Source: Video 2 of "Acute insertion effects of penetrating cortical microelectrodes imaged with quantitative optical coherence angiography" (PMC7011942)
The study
The authors use label-free optical coherence tomography (OCT) through a glass window over the motor cortex of isoflurane-anaesthetised wild-type (C57BL/6J) mice, to follow blood vessels and flow while a microelectrode is inserted in steps.

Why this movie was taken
It shows one control animal (W87) with craniotomy and window but no electrode, imaged at the same time points as the electrode animals. The panels carry no labels; the layout is inferred from the text. Columns, left to right: OCT reflectance (tissue structure), angiogram (bright where blood cells move), and flow map (colour codes estimated flow velocity, calibrated for 0 to 0.8 mm/s; large vessels are mostly outside this range; no colour key given). Rows, top to bottom: depth projections 0-100, 100-300 and 300-500 µm below the window. Four frames, apparently baseline and three time steps; the third step is about 1.5 h after baseline. Each panel is probably a 1 × 2 mm strip; no scale bar in the frames.

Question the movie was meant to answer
Without an electrode, do the cortical vessels and their blood flow change over the imaging session, and if so, how and at which depths?

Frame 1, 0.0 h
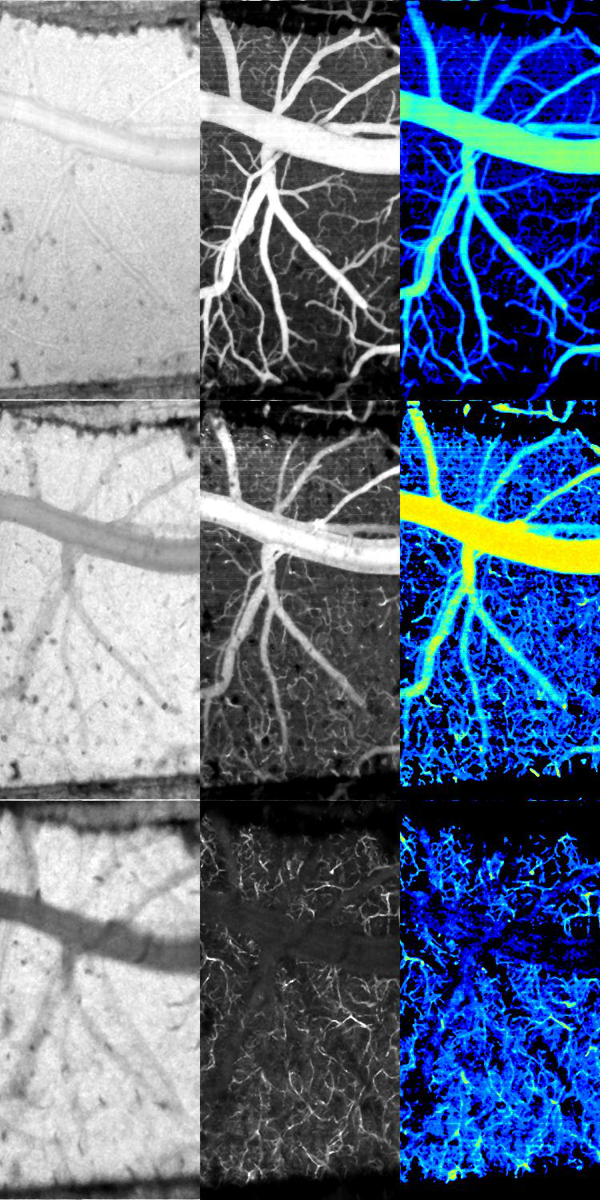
The living mouse motor cortex is supplied by a layered vascular network. Pial arteries spread over the surface and send penetrating arterioles down into the tissue, where capillaries exchange oxygen and nutrients with neurons and glia; venules then return the blood to pial veins. Normally, arteriolar smooth muscle and pericytes match flow to local demand. Isoflurane dilates vessels and dampens that matching, so this electrode-free control asks whether anaesthesia, craniotomy and window alone shift perfusion over about 1.5 h.

At baseline the cortex is perfused at every depth, but its capillary bed is only patchily detected. Moving red cells, which generate the angiogram signal, fill a wide surface trunk and its tapering branches; the trunk's calibre and the branches joining it suggest a pial vein, though flow direction is not shown. One slimmer oblique vessel instead passes across the trunk and re-emerges on its far side, so it is probably a pial artery. Between 100 and 300 µm, a broken capillary mesh carries slower estimated flow than the trunk, whose own velocity probably exceeds the calibrated range. The large vessels repeated at this depth are probably partly optical tails of the surface ones. At 300-500 µm mainly scattered capillary segments carry signal, few of them closing into loops; many capillaries probably carry too few red cells, or return too little light, to register. The trunk's blood shadows the tissue beneath it, so the missing capillaries there do not indicate ischaemia. Some of the small dark spots in the reflectance, such as one where a surface vein ends, are probably penetrating vessels seen end-on.

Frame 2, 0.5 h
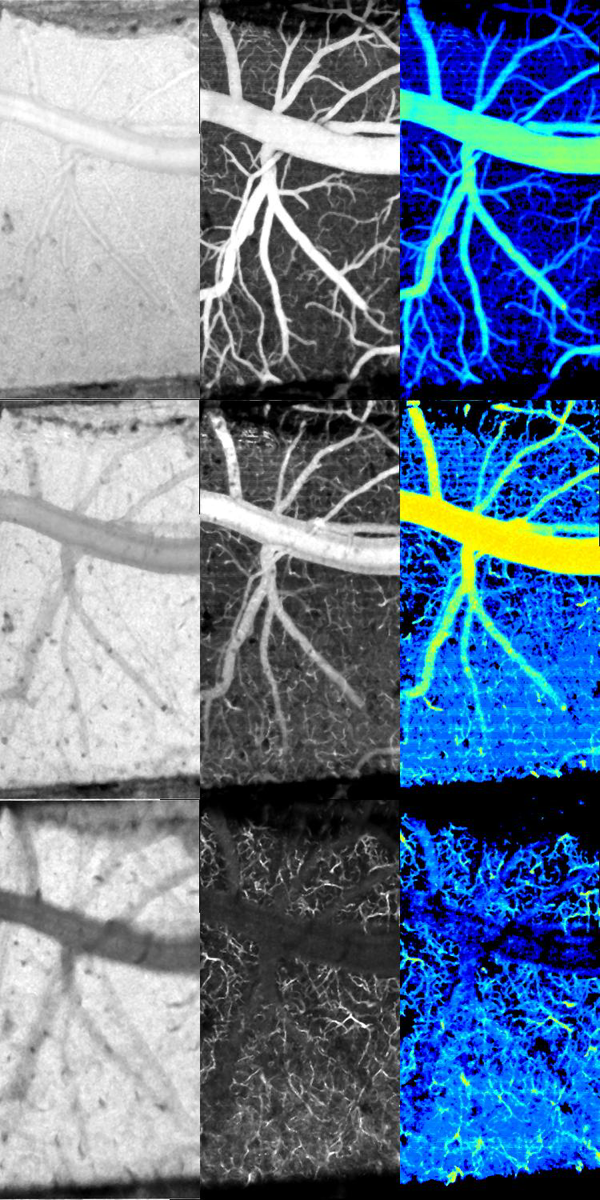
The cortical vessels keep their architecture over this first interval, and the artery crossing the trunk has not dilated: its calibre stays within about 2% of baseline upstream of the crossing. The trunk and several vein branches are only a few percent wider, too little to be confident of. Between 100 and 300 µm, however, estimated flow now fills nearly all the tissue between capillaries. Blood stays inside vessels, and the angiogram at this depth shows no matching new capillaries, so this is probably not a perfusion surge; the bands along the scan direction suggest small brain movements from breathing or heartbeat, read as flow.

At 300-500 µm, the same capillaries persist and more segments show up in both angiogram and flow map, although far from the trunk the flow map also has some of the same diffuse filling. Isoflurane vasodilation could raise capillary red-cell flux, bringing sparsely filled segments above detection, but the crossing artery gives no sign of it yet. Better signal at depth or added motion could do the same, so a real increase remains possible but unproven. Estimated velocity rises in the vein branches, with the same doubt, but not in the crossing artery. No perfusion loss is evident.

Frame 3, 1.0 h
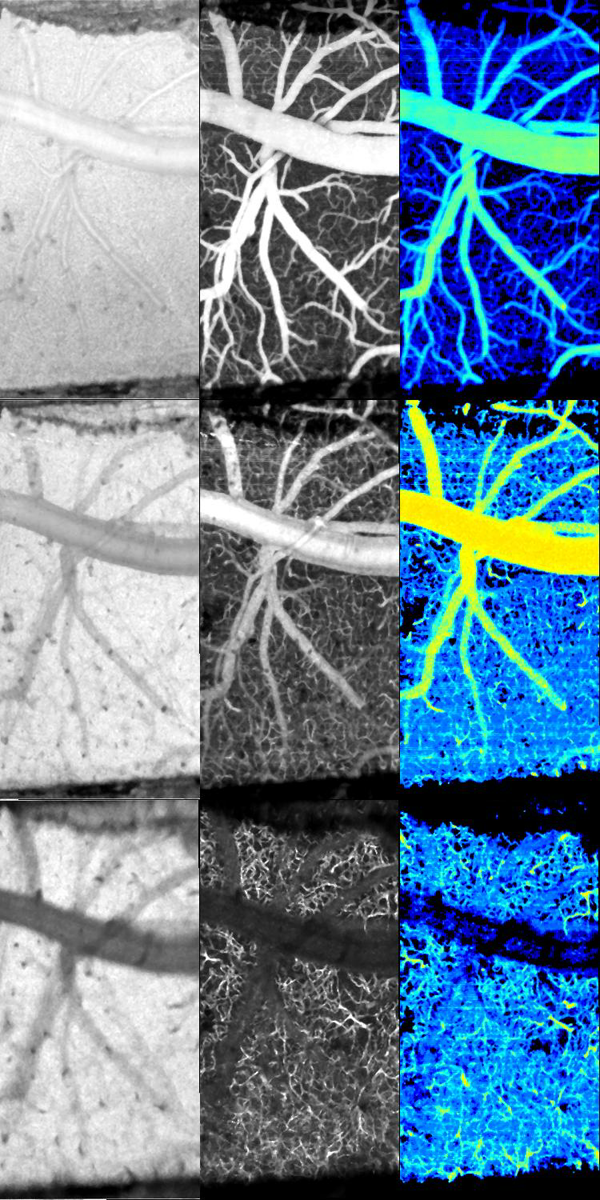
The arterial supply has opened, and more of the deep capillary bed now carries detectable red-cell flow. The artery that crosses the trunk, unchanged at 0.5 h, is now about 30% wider than at baseline, and its shadow across the trunk is stronger. The vein branches are about 15-25% wider and the trunk about 10%. Arteries dilating would raise capillary inflow, and the veins may then distend passively with the extra blood. In adult mice isoflurane dilates cortical arterioles by about 60% but leaves venules nearly unchanged, and the effect peaks within 15 minutes and then holds (PMC11568297). A delay of more than half an hour therefore does not fit simple anaesthetic onset; deepening anaesthesia, rising blood carbon dioxide or recovery from surgical constriction could be involved, but none is measured here.

At 300-500 µm, previously isolated segments connect into closed loops on both sides of the trunk, around the same bright capillaries as before. Because these segments appear in the angiogram as well as the flow map, with dark tissue between them, motion alone explains this less well than the earlier diffuse filling. An hour is too short for capillary growth, so existing capillaries have probably gained red-cell flux. The deep tissue reflectance has barely changed, which gives no support to a simple gain in light at depth; the capillary mesh is clearer at 100-300 µm too. The faint flow speckle beneath the trunk lies in its shadow, without resolved capillaries, and is probably noise.

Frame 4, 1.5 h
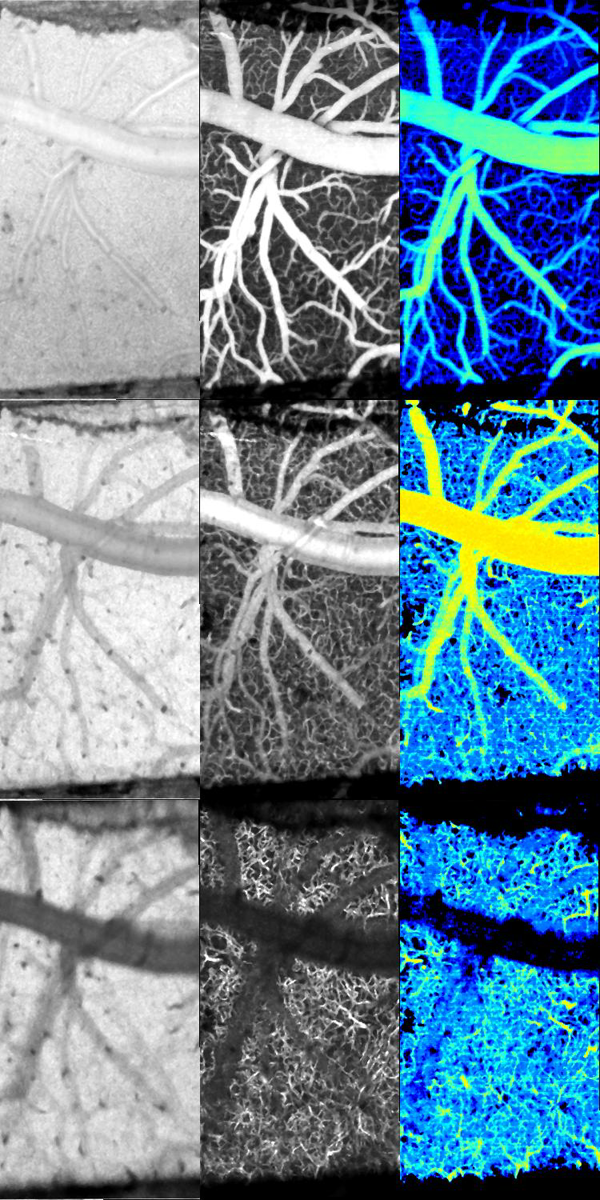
The artery crossing the trunk keeps dilating, and the capillary bed continues to fill. The artery is now about 50% wider than at baseline, and its continuation beyond the trunk has thickened by a similar amount, carrying faster estimated flow. The trunk and vein branches hold the calibre they reached at 1.0 h, so this second step is mainly arterial, as expected if smooth muscle is still relaxing upstream of the capillaries.

At 300-500 µm, capillaries beside the trunk form a denser mesh, and a patch that showed little resolved capillary flow at 1.0 h now fills in. The same bright capillaries persist, so existing segments have probably gained red-cell flux. In other mice isoflurane raised capillary red-cell flow alongside pial dilation (PMC4775210). The mesh between 100 and 300 µm also gains many segments in the angiogram, and fine vessels now stand out in the flow map where it was nearly uniform at 0.5 h, which makes brain movement a weaker explanation. Deep tissue reflectance is slightly lower rather than higher, so a simple gain in light at depth does not explain the filling, though focus could still contribute. One small patch at 100-300 µm goes the other way and loses part of its detectable flow; the movie does not show why. The faint flow speckle beneath the trunk has mostly faded, consistent with shadow-zone noise.

Over 1.5 h, this control keeps its vascular layout but not a constant arterial calibre or capillary signal, so apparent flow gains in implanted animals cannot be attributed to an electrode alone.

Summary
The motor cortex is perfused by pial arteries feeding penetrating arterioles and a capillary mesh, which drains to pial veins. Upstream arteriolar tone largely sets capillary red-cell flux.

At baseline (0 h), all depths are perfused, but flow at 300-500 µm is detected mainly in scattered capillaries. By 0.5 h, more deep segments carry signal; the diffuse filling at 100-300 µm is probably mostly motion, because the angiogram gains no capillaries there. By 1.0 h, deep segments link into loops, and by 1.5 h the mesh is denser at both depths. Capillaries cannot grow this fast, so existing ones have probably gained flux.

The probable artery crossing the trunk is unchanged at 0.5 h, about 30% wider than baseline at 1.0 h and about 50% wider at 1.5 h. Vein branches widen by about 15-25% and the trunk, probably a vein, by about 10% by 1.0 h, then stop. Arterial smooth muscle relaxing would explain both the dilation and the capillary filling, with veins distending passively. Its trigger is not shown: isoflurane alone normally acts within 15 minutes and spares venules (PMC11568297).

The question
Yes: vessel layout stays stable without an electrode, but calibre and apparent flow change. The movie answers this partly. Capillary signal rises throughout at 300-500 µm; at 100-300 µm resolved capillaries increase only after 0.5 h and keep increasing to 1.5 h. Estimated flow rises in the vein branches by 0.5 h and further by 1.0 h, but in the crossing artery only from 1.0 h. At the surface, the fine vessels become clearer while estimated trunk flow barely changes. Apart from one small patch at 100-300 µm, no perfusion loss appears outside shadowed tissue. Deep reflectance does not rise, which argues against a simple gain in light at depth, but motion and focus are not fully excluded. Trunk velocity is probably out of range, and this is one animal; another movie in the set without an electrode starts with a dense mesh and changes little, so the drift is not inevitable.

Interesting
1. The crossing artery dilates in two steps while the veins widen less and stop at 1.0 h, suggesting active arterial relaxation with passive venous filling. Confidence is high for the widening and moderate for artery identity. Measure diameters and flow direction with two-photon microscopy and Doppler OCT while recording blood carbon dioxide, blood pressure and anaesthetic depth from the end of surgery.

2. The same deep capillaries stay brightest while neighbours fill in. They may be low-resistance routes, with flow becoming more evenly shared as arterioles or pericytes relax. Confidence is low to moderate, since orientation and focus also affect brightness. Track red-cell flux in individual capillaries and image labelled pericytes while varying isoflurane or carbon dioxide.

3. Deep filling is uneven: at 0 and 0.5 h the flow map is densest far from the trunk on the side of the large branching tree, while both sides are well filled by 1.0 h. Arteriolar territories might dilate at different times. Confidence is low, because window tilt, focus or motion could do this. Repeat with refocusing and a flow-independent plasma dye.

